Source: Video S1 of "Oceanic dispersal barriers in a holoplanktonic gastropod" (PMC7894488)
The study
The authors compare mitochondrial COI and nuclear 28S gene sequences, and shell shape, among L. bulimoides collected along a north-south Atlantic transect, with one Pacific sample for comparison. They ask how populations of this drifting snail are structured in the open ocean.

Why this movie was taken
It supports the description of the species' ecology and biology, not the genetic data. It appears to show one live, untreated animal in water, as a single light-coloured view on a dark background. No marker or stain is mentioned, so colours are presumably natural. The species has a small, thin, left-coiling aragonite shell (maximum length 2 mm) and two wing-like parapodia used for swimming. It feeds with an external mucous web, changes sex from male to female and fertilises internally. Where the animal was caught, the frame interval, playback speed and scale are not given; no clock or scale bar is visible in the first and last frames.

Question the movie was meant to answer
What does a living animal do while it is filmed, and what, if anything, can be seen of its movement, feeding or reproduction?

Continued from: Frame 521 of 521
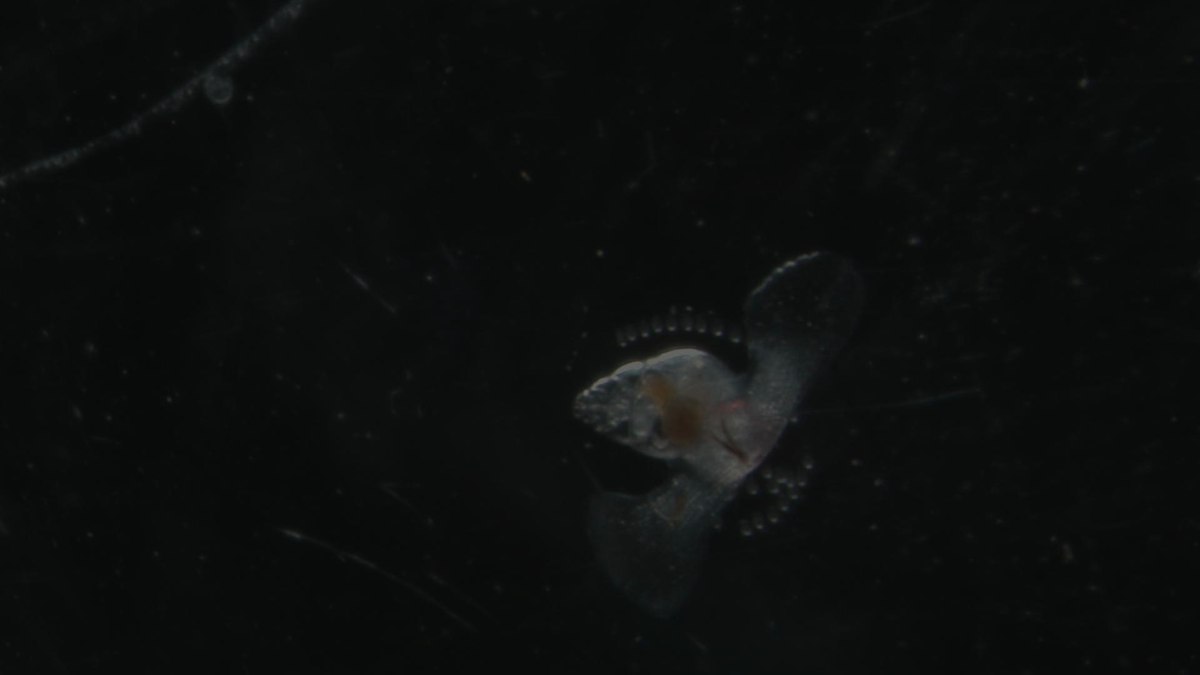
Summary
*Limacina bulimoides* swims with two parapodia, muscular wings derived from the foot, while its thin shell carries the viscera. In other *Limacina*, muscle working against internal fluid pressure drives the wings. Here the snail alternated brief bouts of stroking with long rests. Times are frame numbers, as no clock is shown.

- Frames 1–9: the wings folded back past the shell and reopened. The shell turned by about a quarter-turn and the viscera moved about half a shell length.
- Frames 15–123: the snail rested with wings spread.
- Frames 123–133: a burst carried the body about two shell lengths, then most of the way back. The wings folded ahead of the head, then swept back along the shell.
- Frames 133–521: the body slowed and the wings unfolded gradually and unequally, perhaps through muscle tone and fluid pressure, with some slow tilt or roll of the animal.

Beads stayed beside the animal throughout. The long row stretched toward the departing snail, suggesting a mucous link, but mostly stayed put when the wings moved slowly. Late in the movie the inner beads of the head cluster moved with the head while the outer ones stayed with the debris.

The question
The movie answers this partly. Movement is clear: the snail makes folding-and-reopening strokes (frames 1–9 and 123–133) separated by long spread-wing rests (frames 15–123 and 199–521). Blur hides the stroke mechanics, and each bout could contain more than one wingbeat. Feeding is not shown. No web is visible and no particle is seen entering the mouth. The flake that slowed along one wing by frame 123 was left behind in the burst (frames 124–129), so it was not captured. In another shelled pteropod, a mucous web and ciliary tracts carry particles to the mouth (PMC6662407); neither is seen working here. Reproduction is only suggested. Evenly spaced beads in chains (frames 1, 81, 265 and 521) look like eggs in mucous strings; *Limacina helicina antarctica* lays eggs in transparent, ribbon-like mucous masses (PMC4867431). Laying is not visible, and the beads' origin and identity remain unconfirmed.

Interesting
1. More beads near the head after the burst. A short chain at frame 81 has become a branching cluster by frames 129–265, while fewer beads are visible in the long row. The specks that lined the wing before the burst are gone, so one egg string may have slid or refolded across the animal; uncovering or new release is also possible. From frame 331 to 463 the inner strand follows the head, as if attached there. I am fairly confident of these changes, but not their cause. Continuous, higher-magnification filming, then collecting and culturing the beads, would test this.

2. A burst with little net travel. The snail returned most of the way (frames 125–133), ending about a third of a shell length from its earlier rest. Mucous tethering, shell recoil or the dish could explain this; confidence is low. Two flakes had reached the animal just before, so touch may have triggered the burst, but one coincidence cannot show it. High-speed side views in deep water, with strings intact or removed, and controlled touches would separate these.

3. Slow, unequal wing recovery. After the first stroke both wings were spread by frame 6, within about three frames of folding; after the burst they spread at different times (frames 139–463), and one later drew inward. Wings that can open so fast need not wait for slow refilling, so the snail may simply hold them differently after a larger effort. Separate muscle control is possible, but a body roll may contribute; confidence is moderate to low. Two-angle filming with wing-muscle recordings could distinguish these.

